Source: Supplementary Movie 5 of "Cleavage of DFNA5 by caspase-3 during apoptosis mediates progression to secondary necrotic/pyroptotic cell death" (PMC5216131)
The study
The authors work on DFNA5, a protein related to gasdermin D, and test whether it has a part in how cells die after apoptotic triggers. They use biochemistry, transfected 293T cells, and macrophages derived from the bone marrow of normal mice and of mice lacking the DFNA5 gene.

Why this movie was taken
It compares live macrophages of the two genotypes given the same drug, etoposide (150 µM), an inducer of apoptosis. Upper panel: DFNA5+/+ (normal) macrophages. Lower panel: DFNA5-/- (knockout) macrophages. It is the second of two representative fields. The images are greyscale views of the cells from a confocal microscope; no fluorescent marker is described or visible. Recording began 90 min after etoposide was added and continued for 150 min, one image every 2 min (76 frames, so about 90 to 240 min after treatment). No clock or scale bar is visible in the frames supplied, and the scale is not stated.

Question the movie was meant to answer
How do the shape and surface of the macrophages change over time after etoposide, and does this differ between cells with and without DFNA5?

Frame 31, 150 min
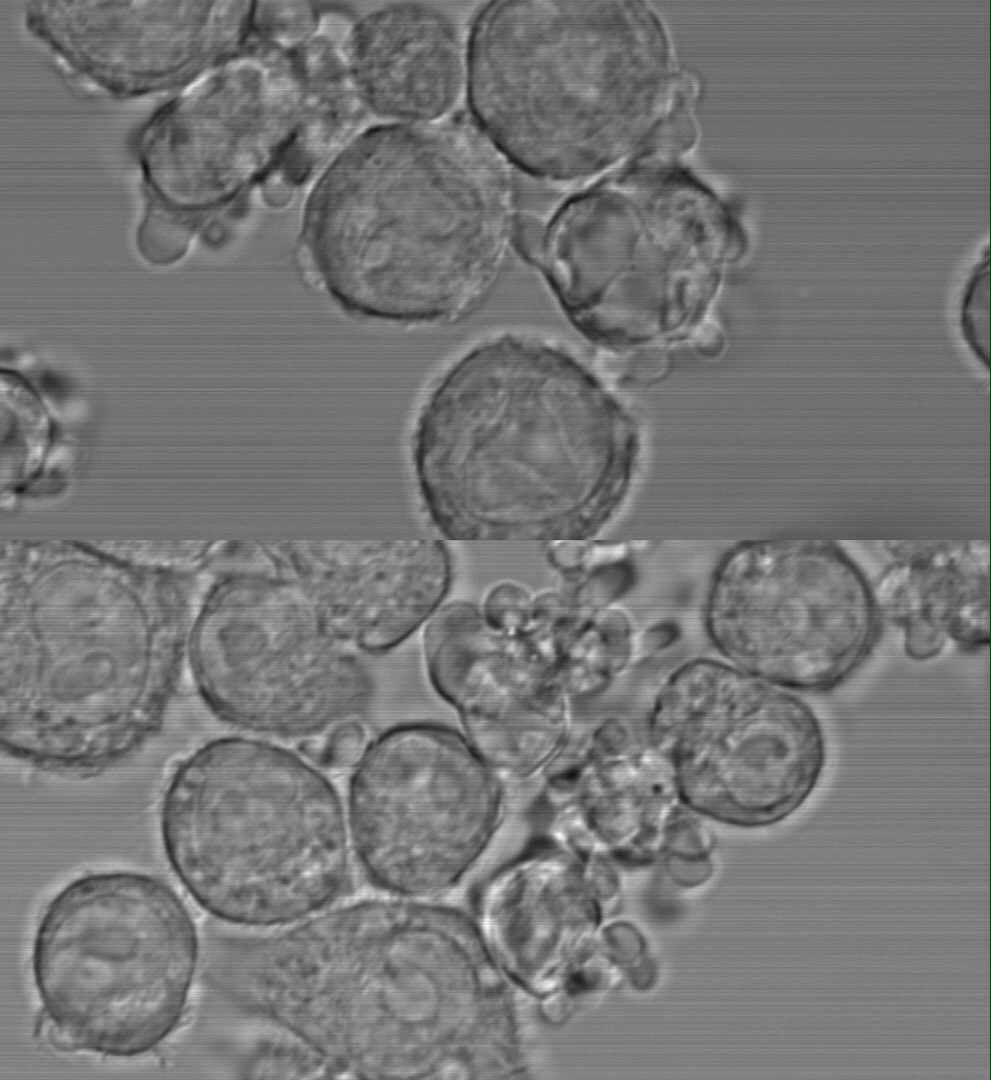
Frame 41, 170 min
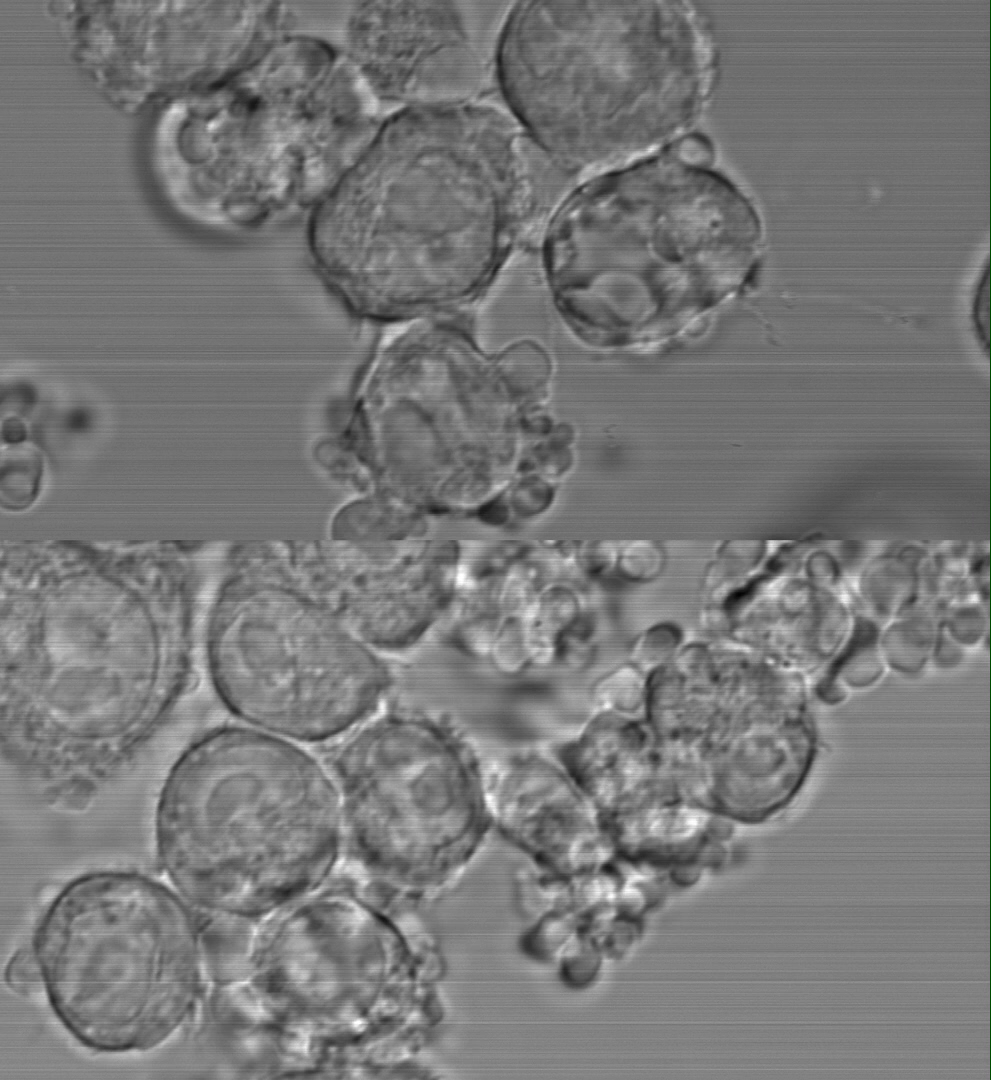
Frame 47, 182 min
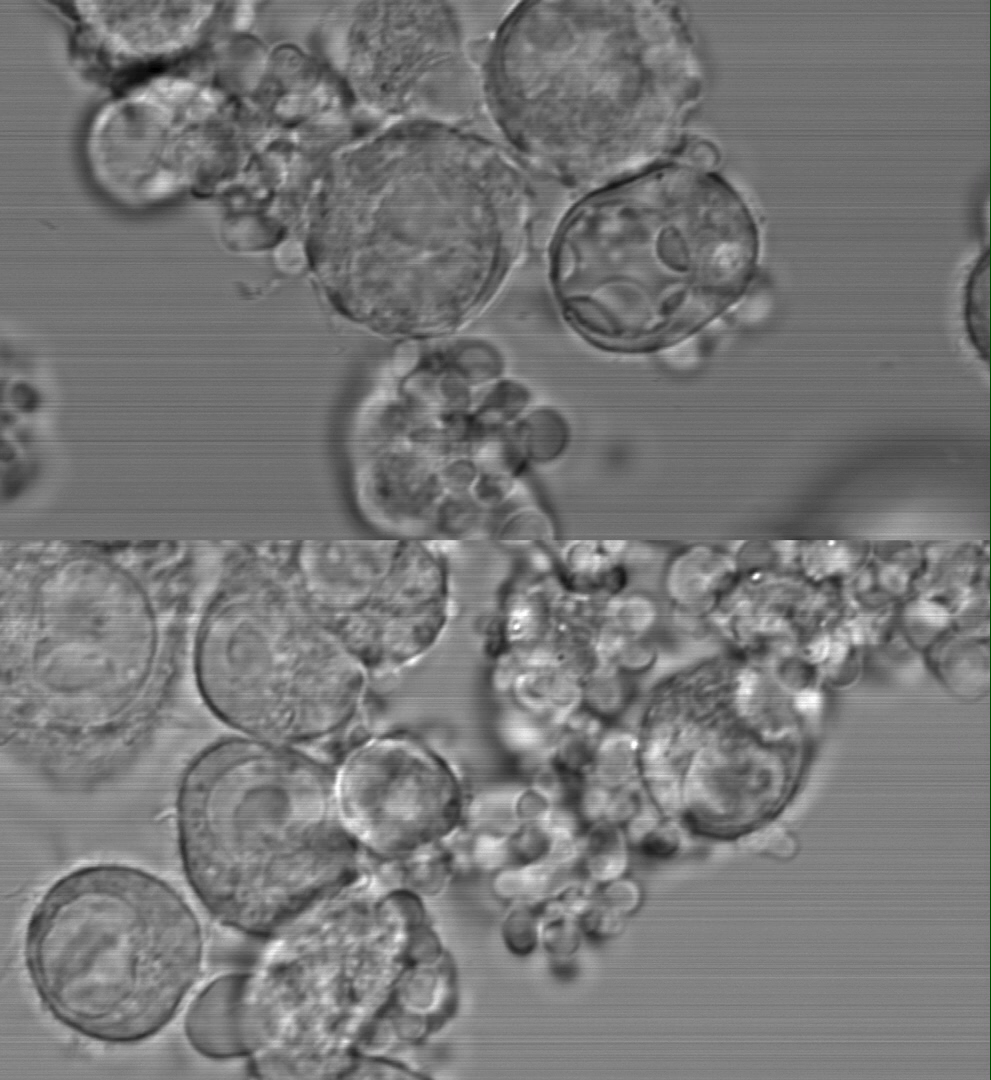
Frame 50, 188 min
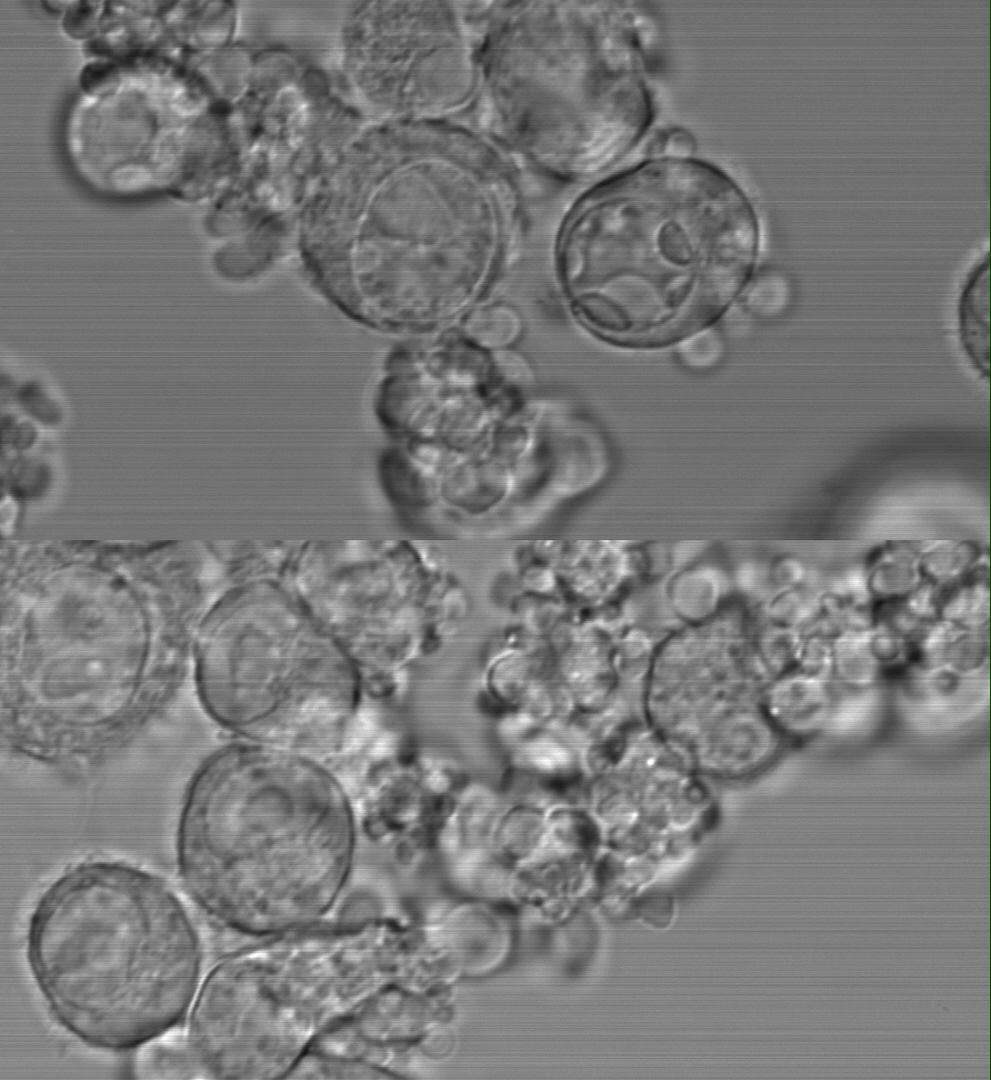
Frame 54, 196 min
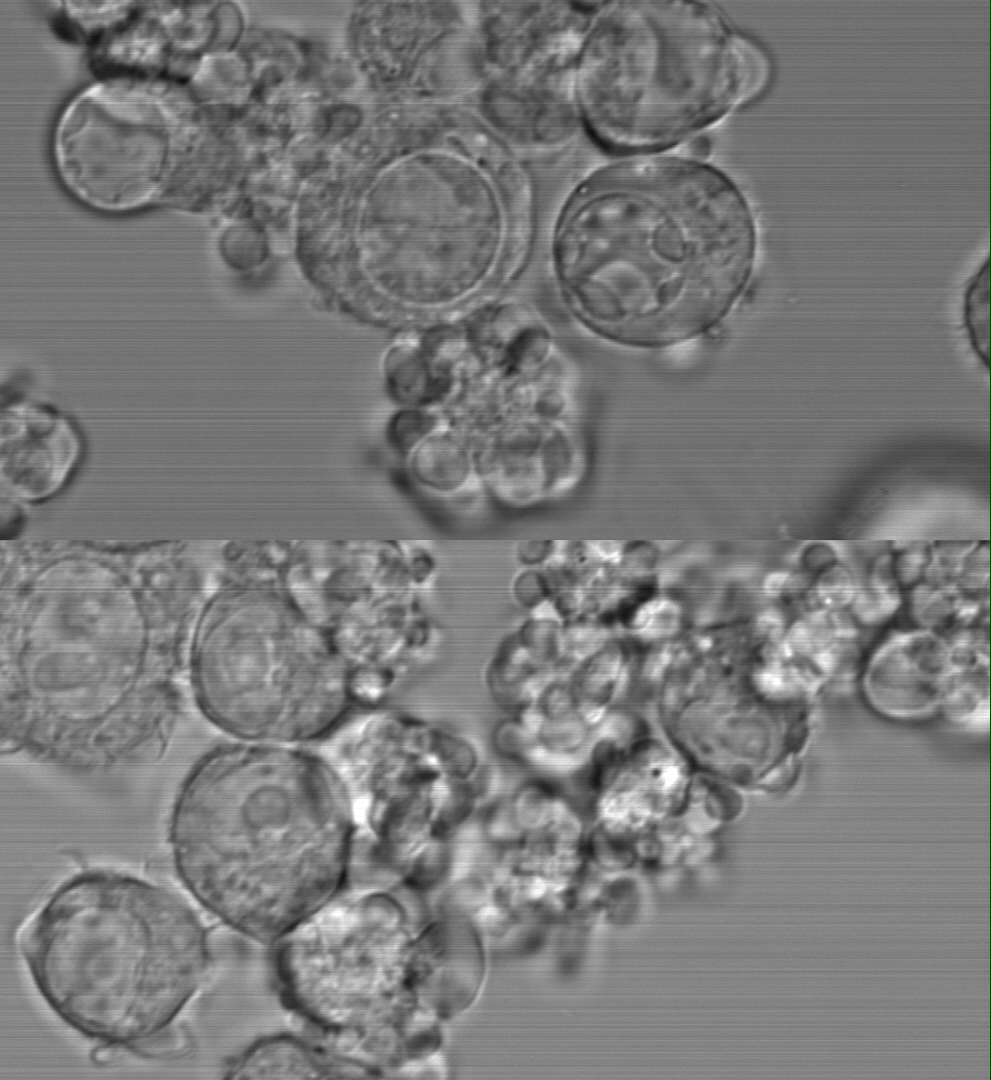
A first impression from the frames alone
Blebbing stops and the cell sits quiet and smooth for tens of minutes before it ruptures within one image interval. Seen: blebs are prominent by 130-150 min, few by 170, and by 192-206 the cell is a smooth sphere with almost motionless contents. The round compartmented body inside shrinks between about 196 and 206 min while the surrounding cytoplasm becomes wider and even. Contrast then collapses between 208 and 210. Inference: contractility has ended (ATP loss, ion leak or cortex disassembly) well before large molecules escape. This would be a sublytic pore stage that membrane repair can hold for a while. The shrinking inner body could mark ionic change or nuclear collapse just before lysis. The lobed normal cell skips this stage and ruptures while still contracting, so arrest is not obligatory.

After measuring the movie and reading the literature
Dying cell stops blebbing, rounds, then bursts
One dying normal macrophage stopped blebbing, re-rounded and re-expanded for about 20 minutes, its nucleus shrinking a little, before losing its contrast between two images; the long smooth stage was clear in only 1 of 8 such cells, and swelling before lysis is already known for this kind of death.

What could not be tested comes first: the movie has no dye, calcium, ATP or volume marker, so pores, ion leak, ATP loss and membrane repair are all inference. The long smooth stage also failed to repeat clearly.

In the target cell the event is real. Large blebs at 128-144 min give way to small buds by 160-182 min and a smooth round outline from about 186 min. Interior contrast falls from 20.3 to 12.4 between 208 and 210 min.

'Quiet' is wrong in part. The cell is re-expanding: about 32,000 px2 before blebbing, 24,200 at 146 min, near 30,000 at 172-194 min and 34,200 at 208 min. Its inner body, most likely the nucleus with clumped chromatin (Supplementary Figure 10a), shrinks from 14,100 to 11,700 px2 between 180 and 208 min, mainly before 196. Opposite changes argue against focus as the cause. The interior is no more still than before, and less still than the later ghost.

Of 8 normal cells that lost contrast in the two etoposide movies, scored by eye, this is the only one with a smooth stage of 20 min or more fully in view. Two are smooth briefly or at the frame edge, one is ambiguous, two stay lobed, one is in two parts and one fades gradually. Movie 4 cell B keeps blebs to about 170 min, is smooth for about 4-6 min, re-expands to 27,100 px2, pales over two intervals, and then balloons to 55,100 px2. Its nucleus also appears to shrink, by eye. So re-expansion before paling is measured in 2 of 2 cells traced, but duration and final size differ greatly. I saw no whole knockout cell re-expand and pale, but did not follow them individually.

The simplest account is known secondary necrosis: a leak, swelling, then loss of contents. The source paper reports blebbing then ballooning in normal cells (Figure 8), and more PI/Annexin V-positive normal than knockout cells at 3 h, without single-cell timing. In GSDMD pyroptosis, arrest of movement and swelling by up to 50% from about 13 min before sudden rupture are published. ATP loss may help end blebbing.

What remains new is a measured example of regrowth after apoptotic shrinkage, with one long smooth stage. It is a new case of a known kind, of low interest until volume, graded dyes and ATP are recorded in many cells of both genotypes, scored blind.

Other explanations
1. ATP loss or cortex breakdown ends blebbing independently of pores: about 35% as a contributor, about 10% as the whole account. For: cytosolic ATP falls after caspase-3 activation and forced ATP loss reduces blebbing in PANX1-knockout cells (PMC7556867). Against as the whole: the cell re-expands. Untested. 2. Sublytic pores held by membrane repair (first reader): about 10%, overlapping the best account. No reversal or shedding burst seen; B's short stage gives it no support. Untested. 3. Focus drift or rotation creates the smoothness and area change: under 10%. Against: cell area rises while the inner body falls, the outline stays sharp, and the break is local to this cell. 4. The inner body is an engulfed corpse or vacuole: about 10%. Against: Supplementary Figure 10a shows Hoechst- and PI-positive clumped nuclei in ballooned normal cells.

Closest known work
Nearest opened: PMC6294780 (passages), GSDMD pyroptosis in BMDMs: gradual swelling from about 13 min before sudden rupture, up to 50% volume, nuclear rounding and condensation around rupture, restrictive permeability first. Same: swelling then abrupt rupture. Differs: caspase-1/GSDMD, no preceding apoptotic bleb phase, nuclear condensation with rather than before rupture. PMC5682879 (passages): movement stops with permeability and swelling, minutes before lysis; GSDMD. PMC5216131 (source): blebbing to ballooning, no timing. PMC7556867 (passages): ATP loss and reduced apoptotic blebbing, no GSDME lysis. PMC6288192 and PMC12697764 (passages): secondary necrosis not requiring GSDME in Jurkat/THP-1 and diphtheria-toxin models. PMC6797504: keyword search of the paper returned nothing; abstract only. Left as new: measured regrowth after apoptotic shrinkage in a DFNA5-expressing macrophage, with the long smooth stage in one cell.

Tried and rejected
My first report said Movie 4 cell B was smooth from frames 39-45; a closer view shows blebs to about 39-41, so this is withdrawn. The idea that lysis generally occurs near starting size is dropped: B balloons to about 55,000 px2. B's traces at frames 11, 15, 35, 40 and 41 misfit and are not used. The first target trace failed before frame 44 and was replaced. Inner-body trace before about frame 46 not used. A motionless interior was not supported. Panel-wide contrast was too coarse for single cells. Window traces of the central cell and C are confounded by movement or the frame edge.

